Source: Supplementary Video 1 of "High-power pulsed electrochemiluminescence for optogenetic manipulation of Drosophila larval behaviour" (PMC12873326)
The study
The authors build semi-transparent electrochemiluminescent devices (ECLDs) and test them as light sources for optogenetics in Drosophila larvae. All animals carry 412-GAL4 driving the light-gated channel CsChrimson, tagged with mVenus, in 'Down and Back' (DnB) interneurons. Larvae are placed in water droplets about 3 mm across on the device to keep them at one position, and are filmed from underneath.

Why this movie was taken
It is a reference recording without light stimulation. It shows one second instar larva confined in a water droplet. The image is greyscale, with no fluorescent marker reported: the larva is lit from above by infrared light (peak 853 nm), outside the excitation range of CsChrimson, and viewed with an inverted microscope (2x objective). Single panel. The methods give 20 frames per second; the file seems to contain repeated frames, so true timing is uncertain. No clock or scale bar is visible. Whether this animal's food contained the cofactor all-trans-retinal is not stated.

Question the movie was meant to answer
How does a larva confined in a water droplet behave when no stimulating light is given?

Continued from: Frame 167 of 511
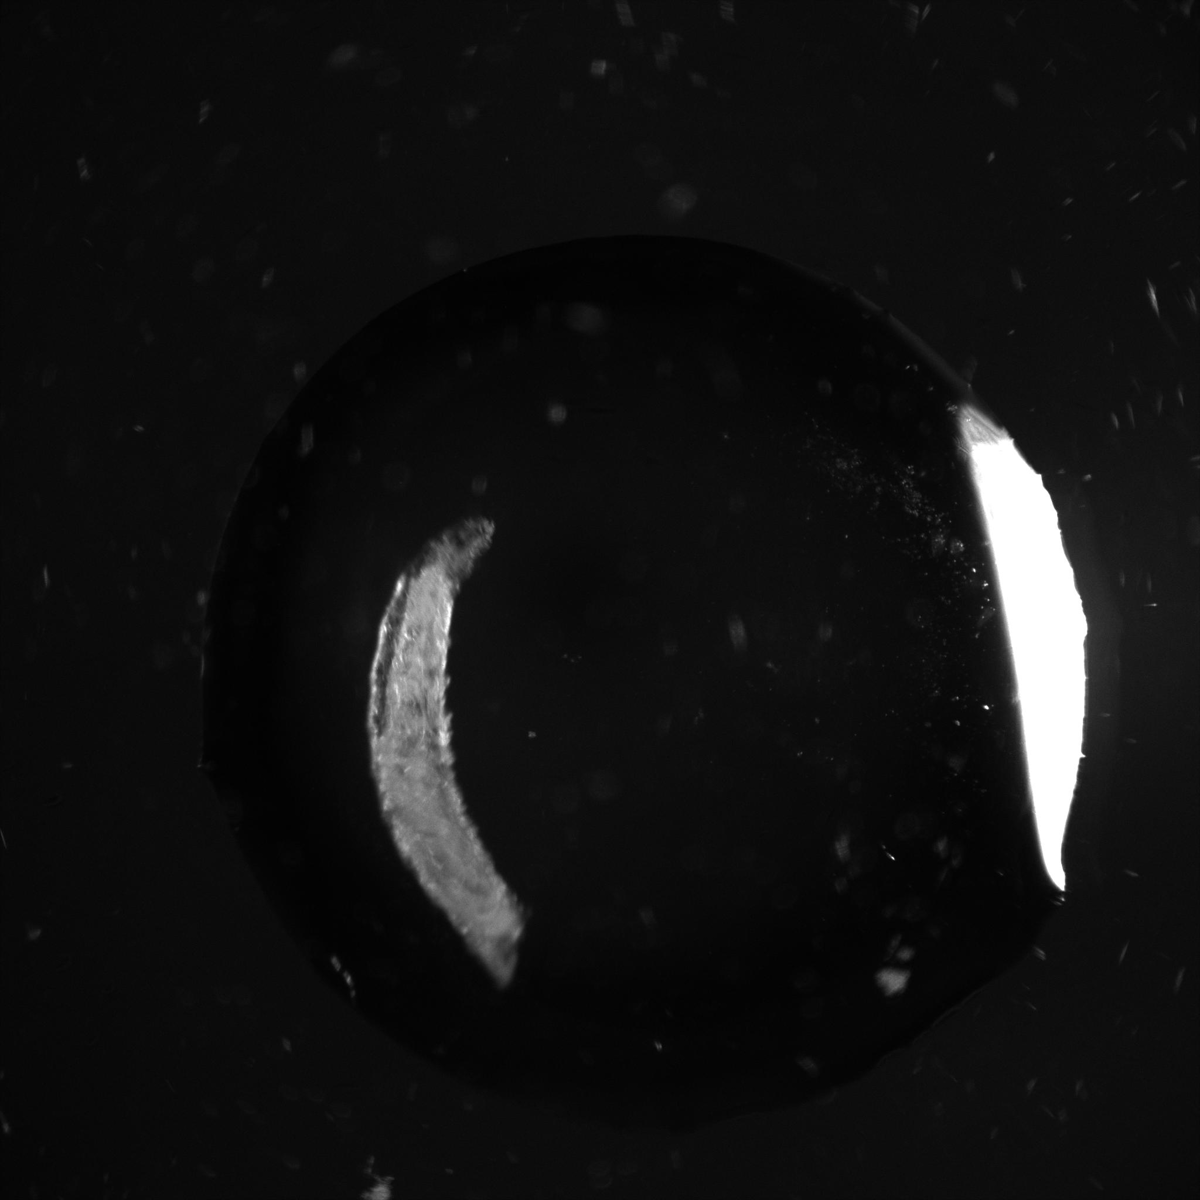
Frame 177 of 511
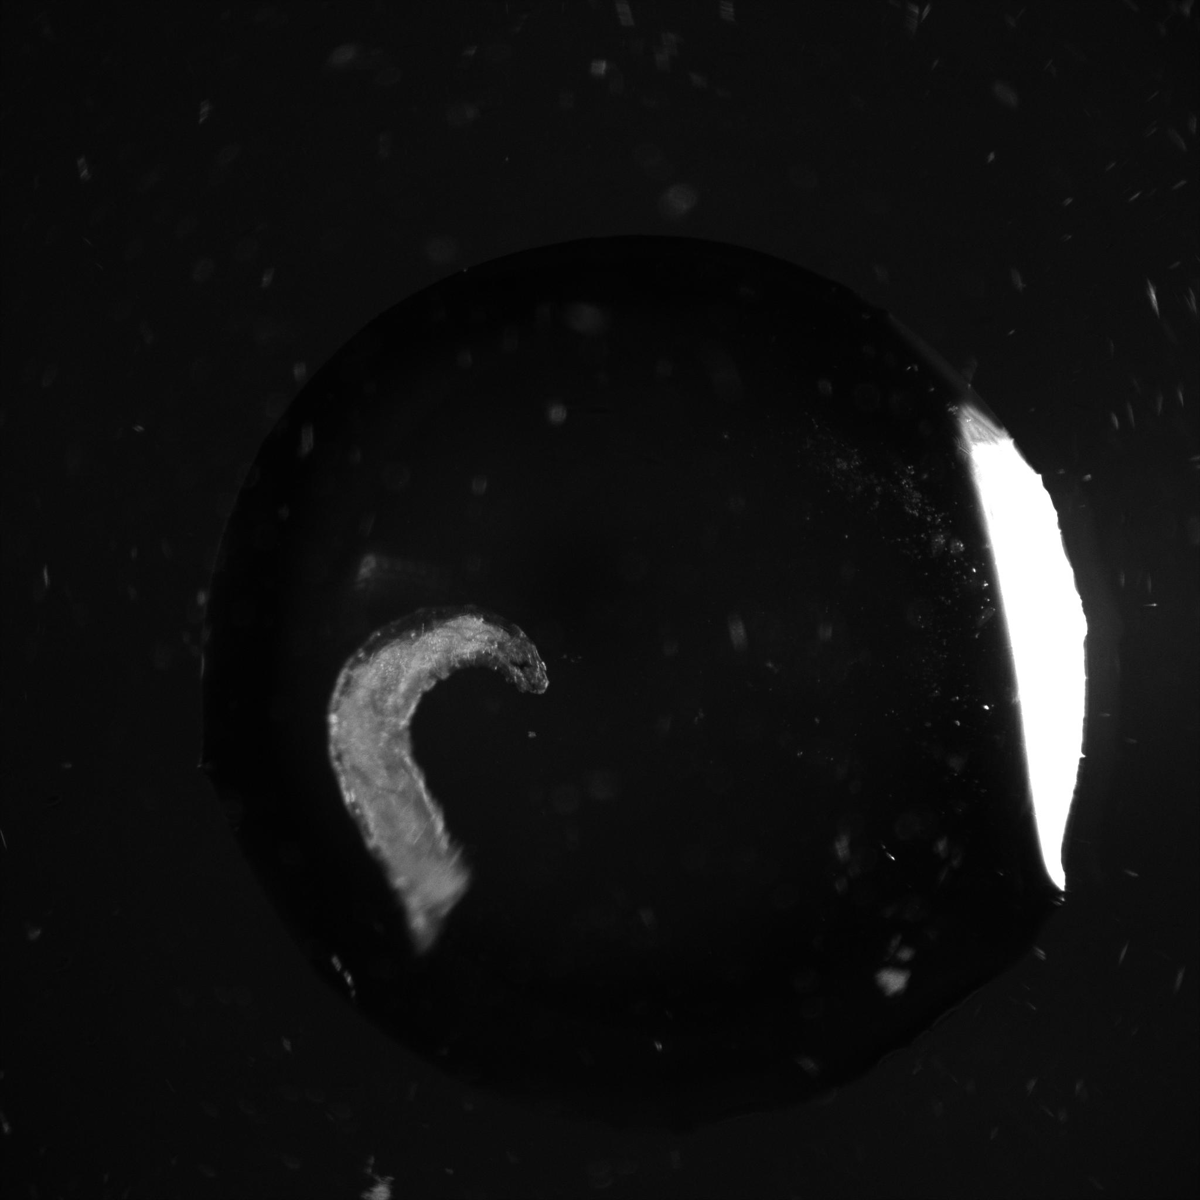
The larva deepens its C-bend, then passes the curvature forward into a tight hook at the head. Both ends first draw inward as mid-body bows toward the droplet's edge. The rear half then straightens and its tip swings back out, while the front keeps curling. One-sided contraction has probably ended in the rear segments but persists or strengthens in the front ones. Bending that began at the head thus unwinds from the tail, so the C-bend is again brief.

The body shortens by nearly a tenth as it curls, so contraction on the concave face probably outweighs stretch on the convex one, though tilt could add to this. The concave face looks finely scalloped, probably because compressed cuticle folds there. The tail stands in profile, with the spiracles on the convex edge, so the concave face is probably the belly and the curl ventral. The translucent front tip shows a small dark internal patch, probably the mouthparts. There is no full roll. Even this strong curl occurs without stimulating light, so bend depth alone would not indicate CsChrimson activation.

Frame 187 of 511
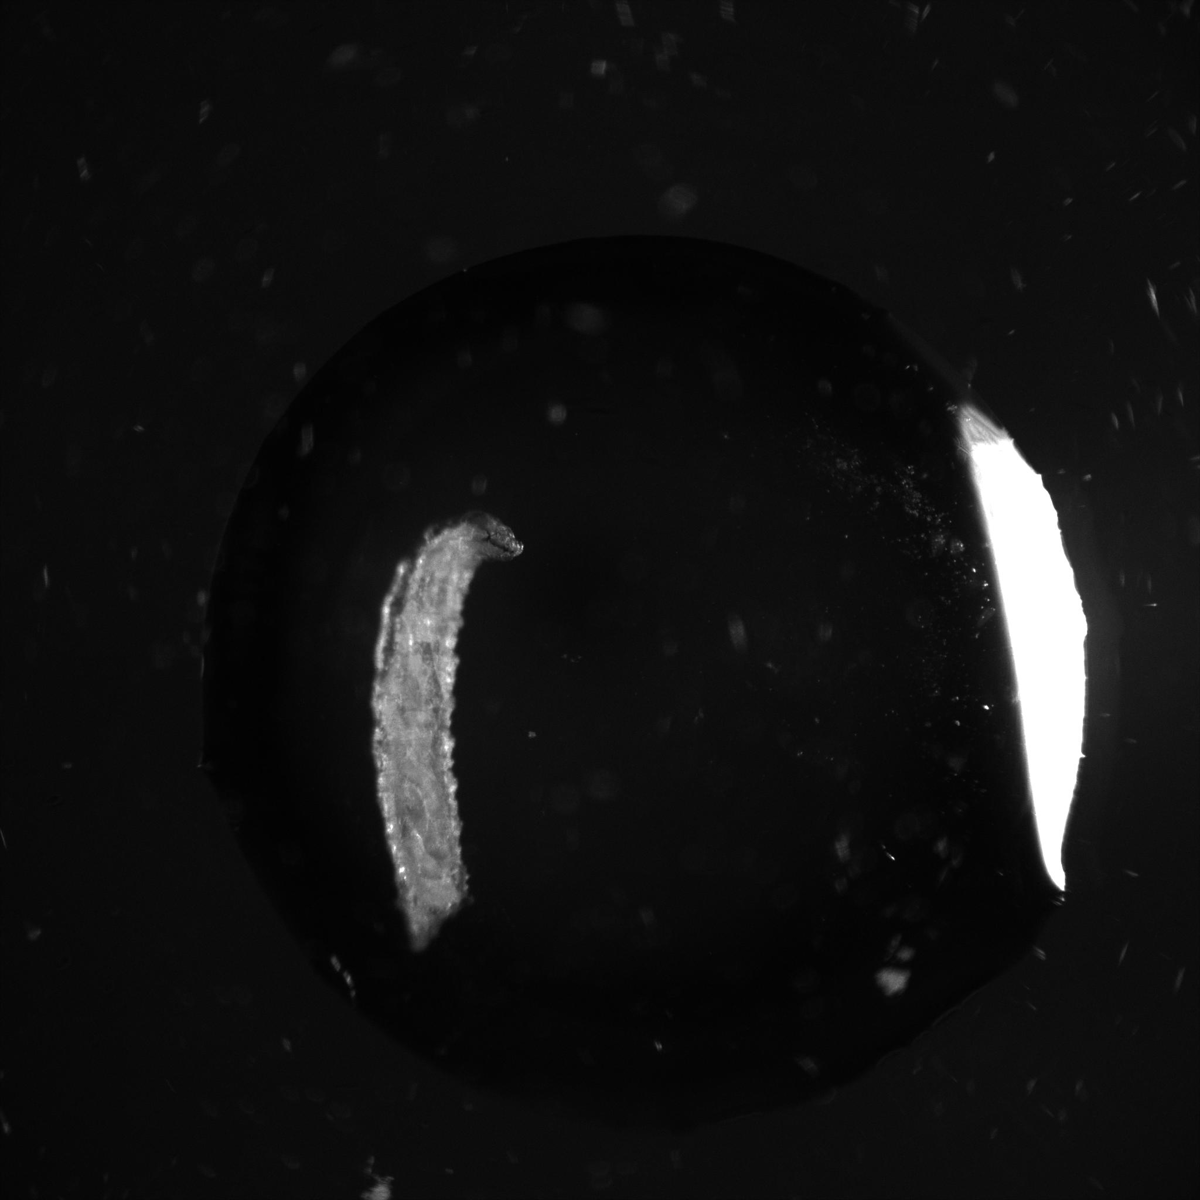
The larva finishes unwinding its C-bend from tail to head, so curvature is pushed forward and survives only as a small hook at the head. The rear settles first and then barely moves. Mid-body straightens next, carrying the front outward while its tip stays flexed to the same side. One-sided contraction is probably ending segment by segment, and persists longest in the front. Body length hardly changes, so this is unbending more than extension of a shortened body.

Dark, branching lines are now clear inside the translucent tip and fit the mouthpart skeleton seen in profile. The tail is in profile too, with the spiracles on the outer, convex edge. Because spiracles are dorsal, the C-bend was probably a flexion toward the belly, not a sideways bend. In other work on nociceptor-evoked rolling, most C-bends also began with ventral flexion (PMC13615696), so this direction alone does not set unstimulated bends apart. The former inner face stays scalloped on the now nearly straight trunk, so those scallops are not only compression folds, as I suggested; segmental folds or residual muscle tone could contribute. A bright line along the convex edge could be a tracheal trunk or the body wall. No roll follows the C-bend.

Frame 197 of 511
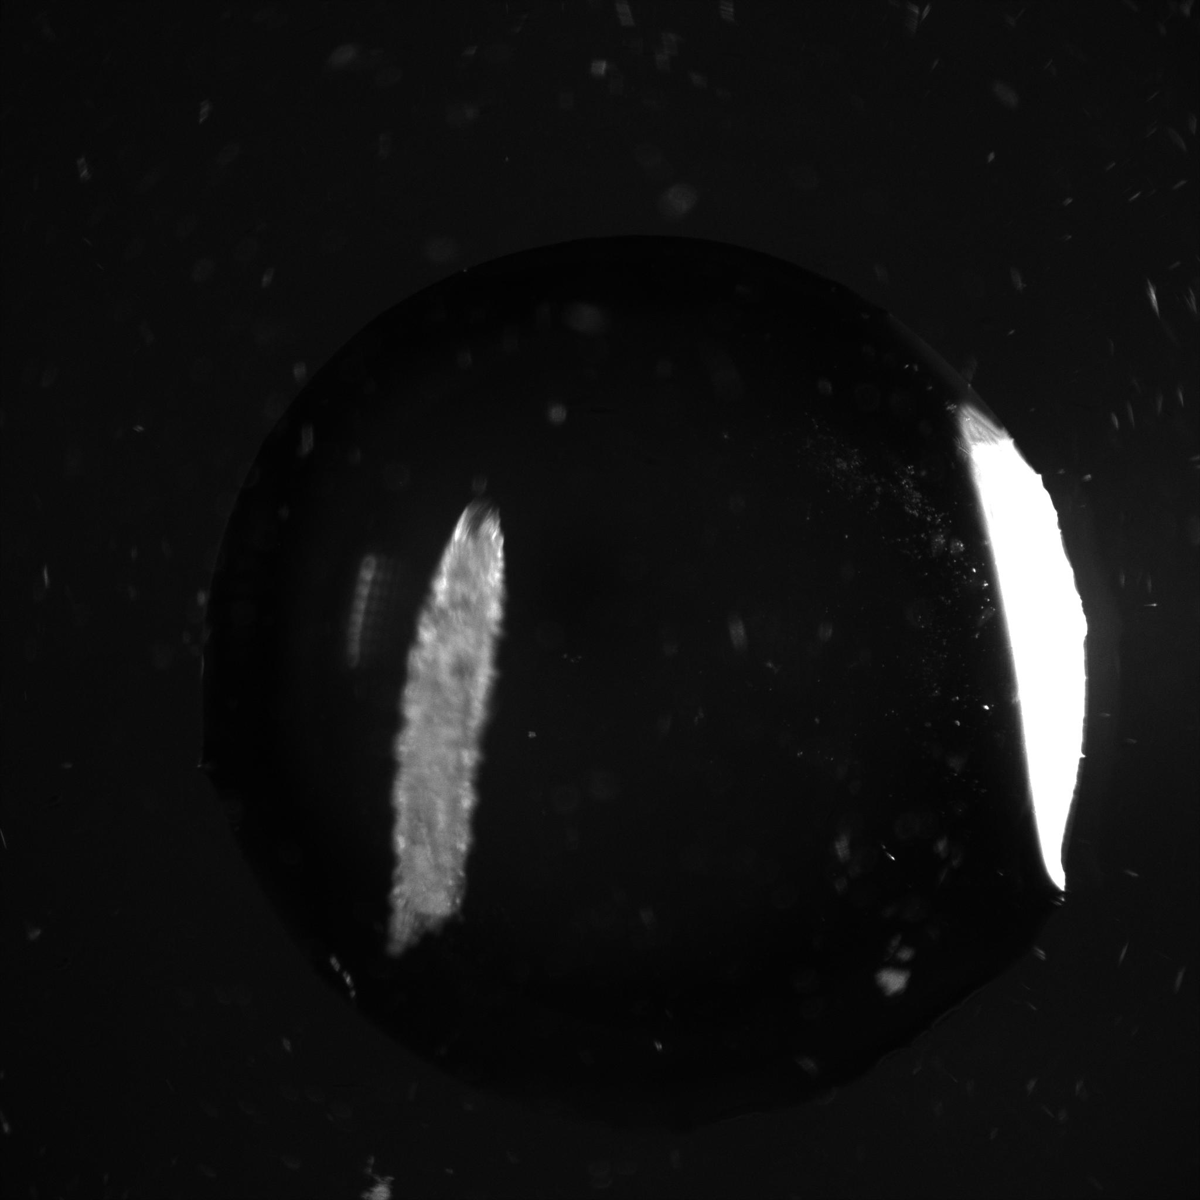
The larva ends the bend by releasing the head hook, so curvature leaves at the head after clearing the rear and mid-body. The head eases outward at first, swings quickly into line with the trunk, and then the remaining gentle bow of mid-body disappears in a late, rapid movement. One-sided contraction probably ends in the front segments, with fluid pressure and elastic cuticle restoring the straight shape. The late straightening could also involve muscles on the formerly stretched side, but no clear counter-bend follows.

The body is no longer than before and perhaps slightly shorter, although tilt or head retraction could explain this. Both flanks remain scalloped while nearly straight, which favours segmental folds over compression by bending alone. The bright flank line fades, consistent with slight twist; the detached streak beside the animal is probably a reflection. The final blur across the whole larva suggests continued movement or a shift in depth, not rest. No complete roll is visible.

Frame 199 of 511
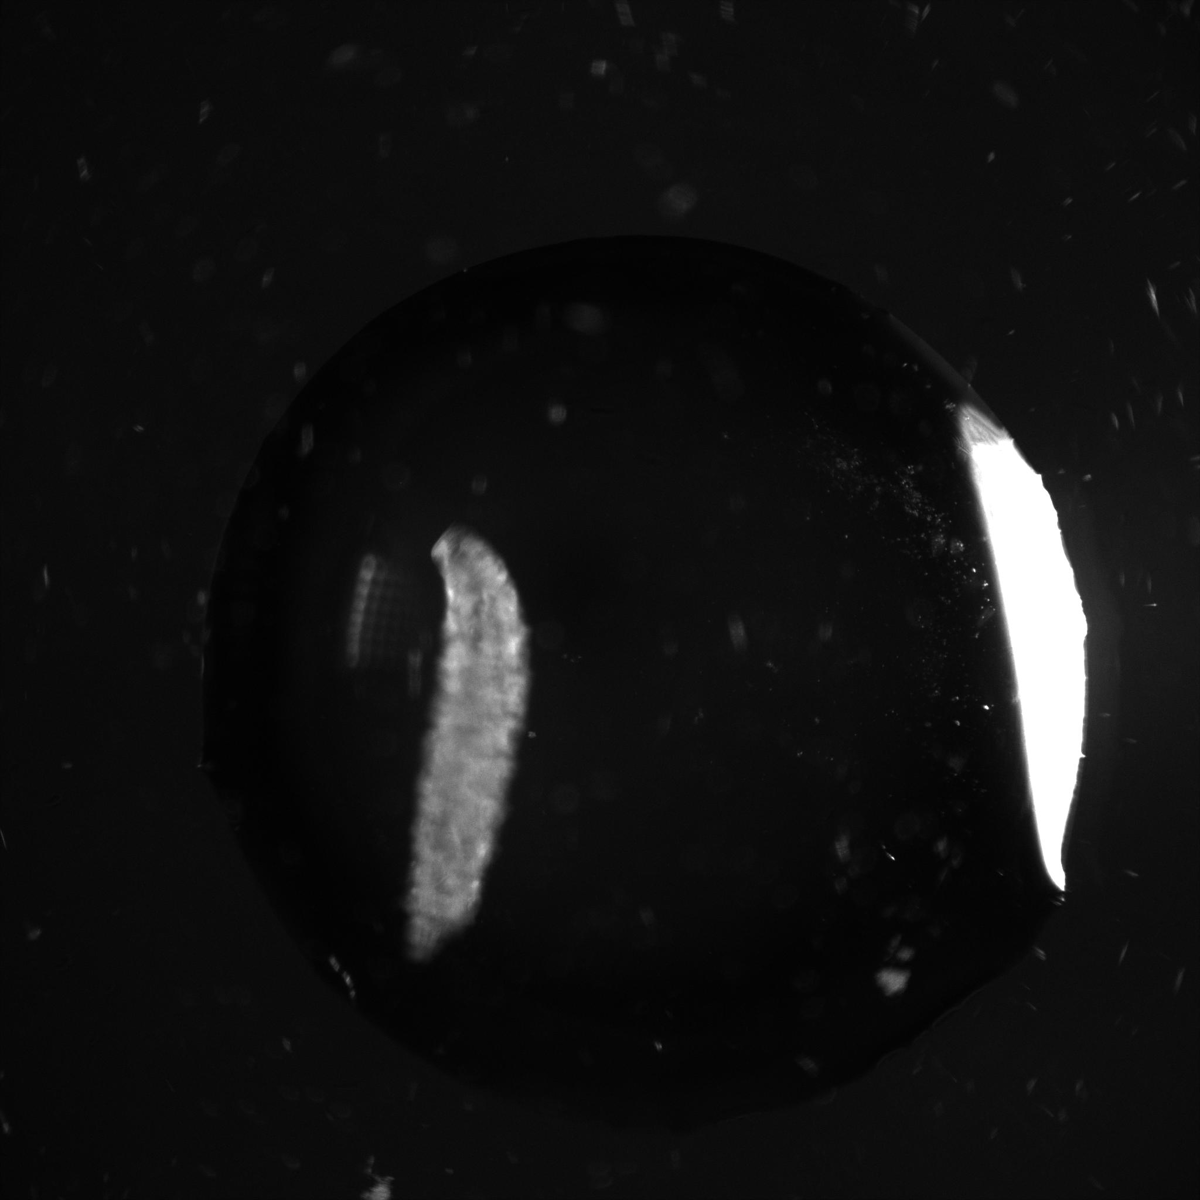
The larva now throws its front half into a counter-bend, contracting on the side opposite the C-bend it has just released. The head first blunts and begins to tip toward the nearer water edge, then hooks clearly that way within a single frame step, while the rear half stays nearly straight. One-sided contraction has probably switched to the other side of the front segments, with the opposing muscles lengthening. Body length along the curve changes little, which fits bending more than general shortening.

As the head goes one way, mid-body bows the other and the tail drifts slightly after it. This is probably recoil: without grip to anchor the rear, the water lets the whole animal shift. I noted no clear counter-bend at the last frame, but the late straightening of mid-body now looks like its probable beginning. The spiracles still stand on the edge toward which the head is turning, so at the rear that edge is dorsal. Unless the front is already twisted, the switch is from flexion toward the belly to flexion toward the back, rather than from left flank to right. Unstimulated bending therefore reverses direction quickly; no complete roll is visible.

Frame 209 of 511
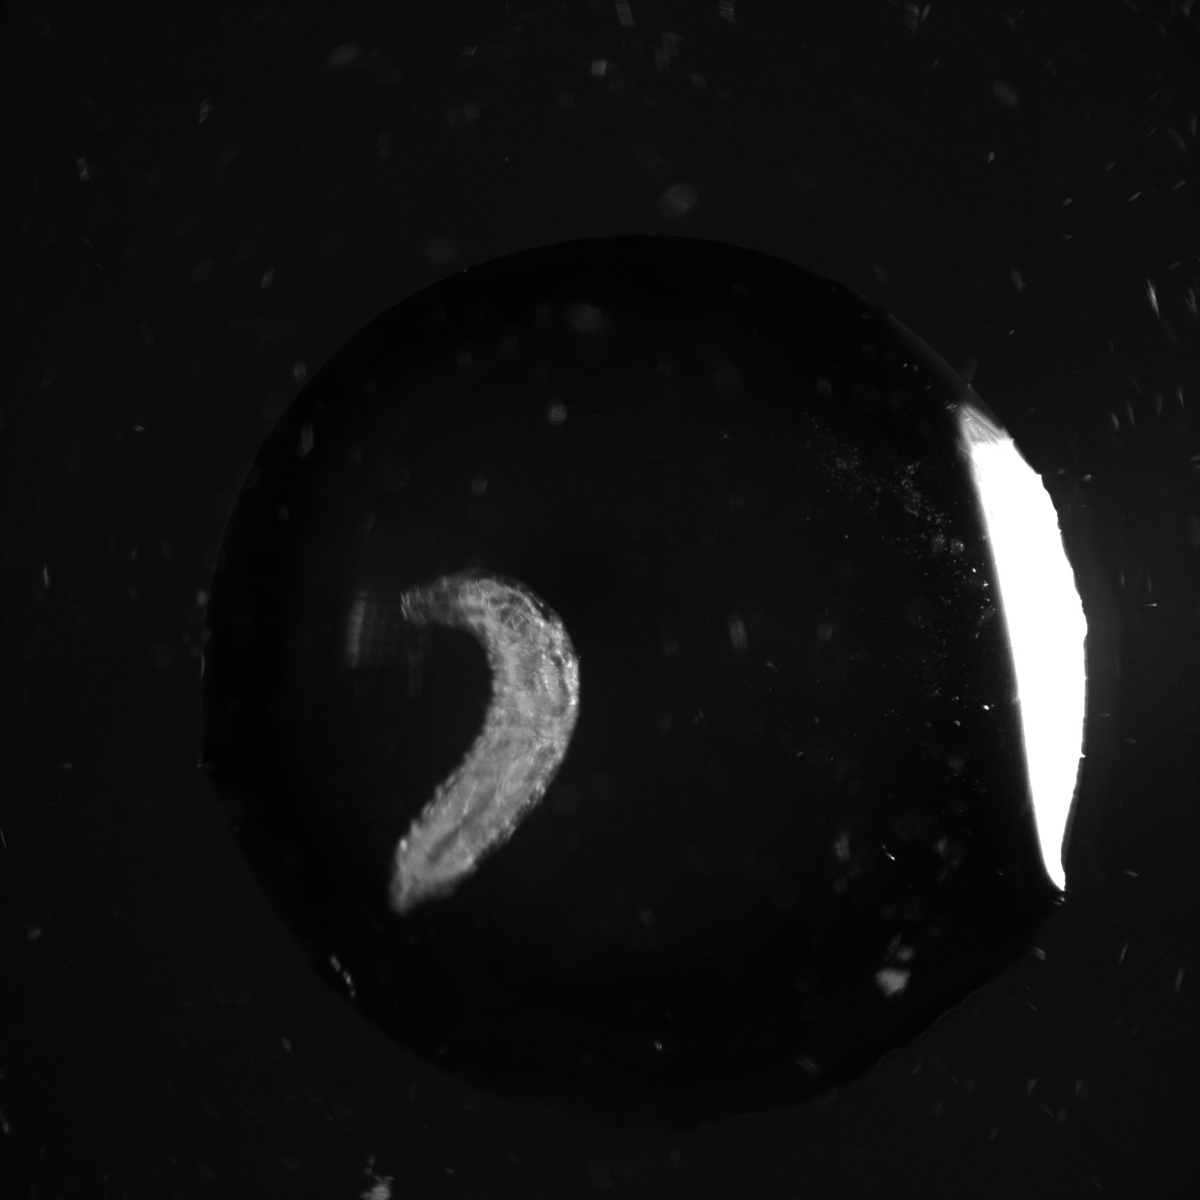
The larva turns its counter-bend into a deep C, recruiting the body from head to tail. The head flexes further first, curvature then spreads into mid-body, and the rear, which had barely moved, swings inward last as mid-body bows away from the nearer water edge. One-sided contraction has probably spread from the front segments into the trunk, with water resistance and recoil helping to move the passive rear. This is the second C-bend to grow out of a head flexion.

The larva rolls as it bends: the spiracles leave the tail's edge and move toward its middle, so the body is turning from profile toward a dorsal or ventral face. The earlier C was probably flexion toward the belly, and this one is becoming more sideways, so the two are not simply bends of opposite flanks. They do show that several muscle groups around the body wall can produce this posture without stimulating light.

Length along the midline is kept or slightly increased, and the translucent head slides out as a slim cone while it bends, which argues against general shortening. Two small bright points at its tip could be the paired sensory lobes or mouth hooks. Internal texture sharpens, probably because the animal moved into focus. No complete roll is visible.

